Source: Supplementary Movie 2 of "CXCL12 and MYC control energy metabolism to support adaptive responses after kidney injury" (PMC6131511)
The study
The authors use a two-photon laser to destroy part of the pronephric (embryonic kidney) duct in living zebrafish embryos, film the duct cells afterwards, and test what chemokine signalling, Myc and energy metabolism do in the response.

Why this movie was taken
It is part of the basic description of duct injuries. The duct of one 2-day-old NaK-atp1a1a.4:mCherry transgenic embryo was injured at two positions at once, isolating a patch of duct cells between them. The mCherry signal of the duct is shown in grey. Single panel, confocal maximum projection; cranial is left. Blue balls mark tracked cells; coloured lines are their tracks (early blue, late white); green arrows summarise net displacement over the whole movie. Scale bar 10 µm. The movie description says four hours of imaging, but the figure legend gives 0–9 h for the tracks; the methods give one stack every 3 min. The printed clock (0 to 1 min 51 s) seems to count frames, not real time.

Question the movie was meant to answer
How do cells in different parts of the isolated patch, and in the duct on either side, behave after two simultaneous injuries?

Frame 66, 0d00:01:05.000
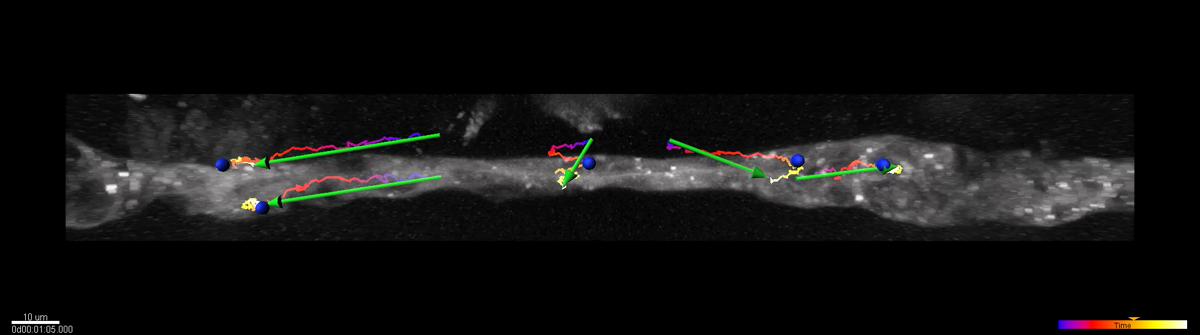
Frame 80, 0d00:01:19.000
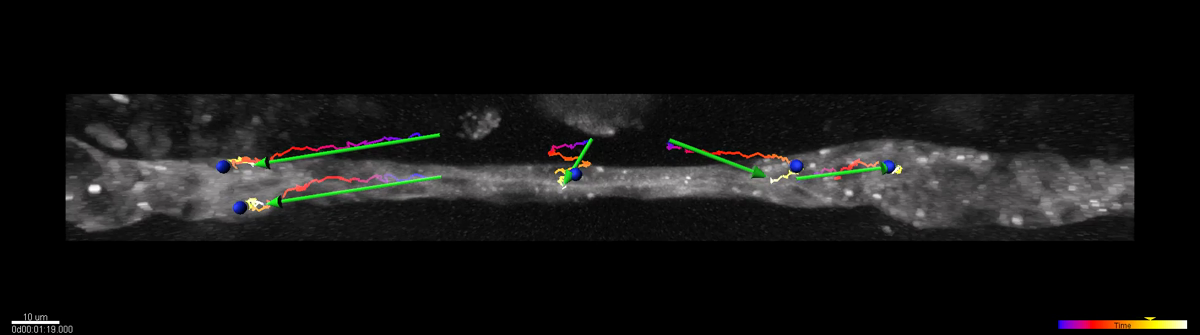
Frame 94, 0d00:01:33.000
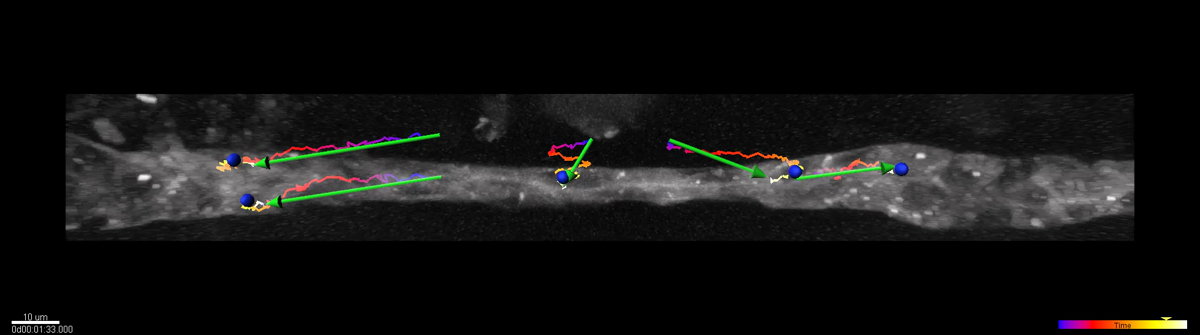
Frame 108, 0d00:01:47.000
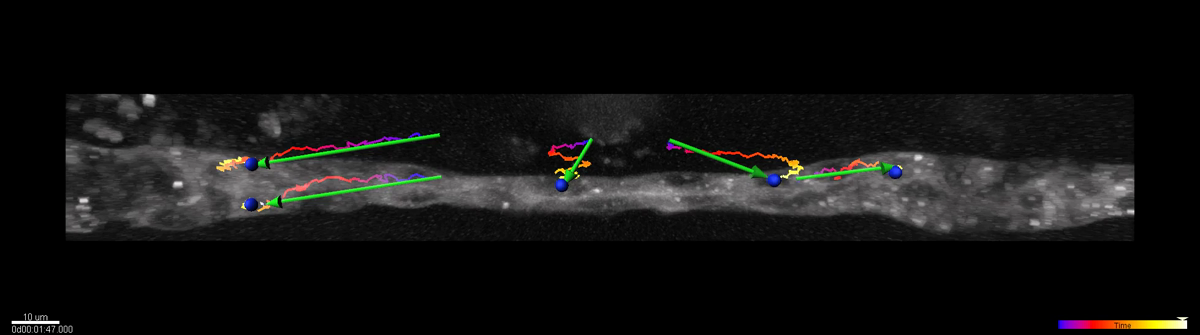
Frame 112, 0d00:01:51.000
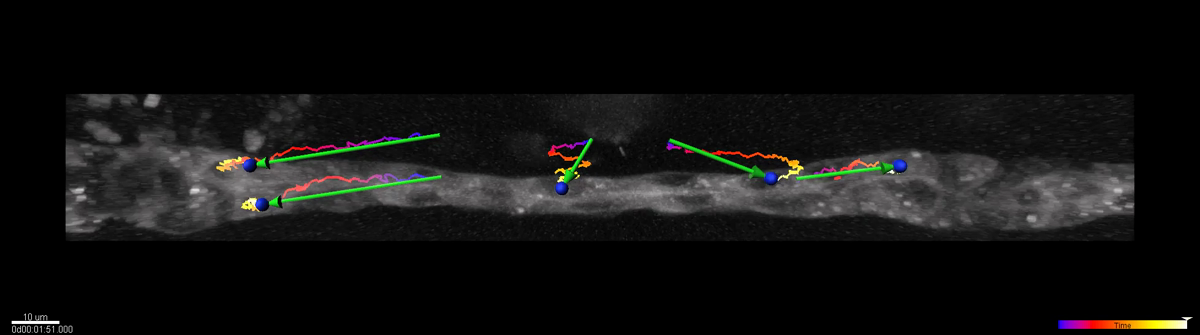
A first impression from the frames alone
A dark, rounded space enlarges in the cranial segment while the new junction and lead cells are displaced back toward the patch. Seen: after the cranial bridge has thickened, a dark space with a rounded caudal end enlarges. The junction and lead cranial cell shift caudally by several µm, while the tissue behind them hardly moves. Known: filtrate enters this tube from its cranial end, and obstruction after laser injury can dilate it. Inference: a mechanical bond forms before a patent lumen, and trapped fluid then pushes on the repaired front and may help end or reverse its migration. Crawling by cranial segment cells, an unlabelled cell or a vacuole remain alternatives.

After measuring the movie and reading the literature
Swollen kidney tube shifts its fresh repair backward
In one film of a cut fish kidney tube, after the two ends touched, a swollen, fluid-like space on the upstream side advanced while the newly joined cells moved about 6 µm back the way they came; the film cannot tell whether fluid pressure, crawling cells or recoil moved them.

The test that matters most could not be run: nothing in this film marks the lumen or removes fluid, so pressure as a cause is untested. All that follows on the junction is one embryo and one cranial junction.

A patch of kidney duct cells, cut off on both sides, sends its cranial end to the cranial stump and touches it around frames 54-60. The first reader saw a dark space grow in the stump while the new junction slipped back. That is real. The patch's bright front is most cranial at frame 74, then moves back about 6.4 µm by frame 110. Both cranial tracked cells follow, by about 7 and 3-4 µm. A cell outside the duct varies by up to about 1.5 µm, so rigid drift is unlikely. The tissue behind is still only after frame 88; before that its outline shifts about 10 px, on a weak match, and caudal outlines also shift caudally.

The dark space needs correcting. A hollow is visible in the stump by frames 52-58. What follows is uneven enlargement, about 17 µm of caudal advance and a second pocket, partly because the stump enters the field. Movies 1 and 6, 2 of 2 readable controls, show such hollows well before contact. The paper ascribes anterior dilation to filtration, and Palmyre 2014, the nearest paper opened, describes upstream obstructive dilation as common. A blocked lumen is therefore likely.

What moves the junction is less certain. Tissue speed falls from x=150 towards the patch, as if the cranial segment pushes, but it is lower and mixed at the field edge, and before the reversal only 1 of 3 cranial positions moved caudally. Caudal migration of cranial cells predicts the same pattern. Lumen growth and reversal begin too close together to be ordered. The inner caudal cell drifts back towards the centre, as recoil of a stretched patch would predict, yet caudal outlines move the other way. In Movie 1 the opposing front does not reverse, with about 10 frames after contact: 0 of 2 movies repeat the shift clearly.

The folded track ends can be seen in Fig. 2b, but no passage read mentions them. The paper finds that repair does not need flow, which does not test events after contact. A later paper says anterior cells resume cranial migration once bridged and patent; continued caudal movement here may mean patency is missing. What is left as new is a backward shift at one junction.

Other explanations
(a) Active caudal migration of cranial cells, with no important role for pressure: about 35%. For: the paper reports that these cells reverse; in Movie 1 the cranial lead cell moved caudally (350 to 480 px) before contact. Against: the segment swells at the same time, so not separated.
(b) Recoil or relaxation of the stretched patch as main cause: about 25%, possibly a contributor. For: the inner caudal cell returns about 800 to 770 px in frames 88-112, so the distance between inner tracked cells shortens from both ends. Against: caudal outlines shift the other way, caudally (+16 to +22 px, frames 76-111), so the shortening is not seen by both measures; recoil alone does not predict cranial tissue moving faster than the junction.
(c) Resumed posterior-to-anterior migration: predicts cranial movement; fits caudal-half texture in frames 98-108, not the cranial junction.
(d) Stage drift or tracking error: about 5%. Against: regions move by different amounts, and bright front, texture and tracked cells agree.
(e) Nucleus, vacuole or unlabelled cell as the dark space: about 12%. The final pocket is larger than the nuclei of frame 1, but small pockets could be nuclei.

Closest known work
PMC4092191 (Palmyre 2014, passages opened): nearest. Same: laser-injured zebrafish tubule, migration until continuity returns, common obstructive dilation upstream that progresses distally and resolves. Different: no backward shift of a joined front in the passages read. What is left as new is that shift only, in one embryo.
PMC6131511 (source, opened): same movie; anterior dilation and caudal migration of anterior cells, no backward shift of the joined front described.
PMC9322613 (2022, passages opened): says anterior cells resume posterior-to-anterior migration only after the gap is bridged and the lumen patent. Here cranial tissue still moves caudally about 50 frames after first contact, compatible with patency still missing, which was not tested.
PMC3399848 (2012, abstract only, not opened): flow-driven migration stretches the tubule in development.

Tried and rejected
Block tracking at x=320-440 gave zero movement because it locked on to the drawn arrows; not used. Duct height by threshold was unstable at the field edge; not used. Dark-area onset (frames 73-76) and front reversal (frame 74) cannot be ordered: same window, and a brightness step falls near 73. The earlier claim that cranial movement precedes reversal was dropped: only 1 of 3 positions supports it. Movie 6 registered to the corpuscle of Stannius suggests at most a small caudal shift, but registration jitters by over 20 px. Dark-edge values for frames 54-70 follow the gap or bridge, not the lumen.

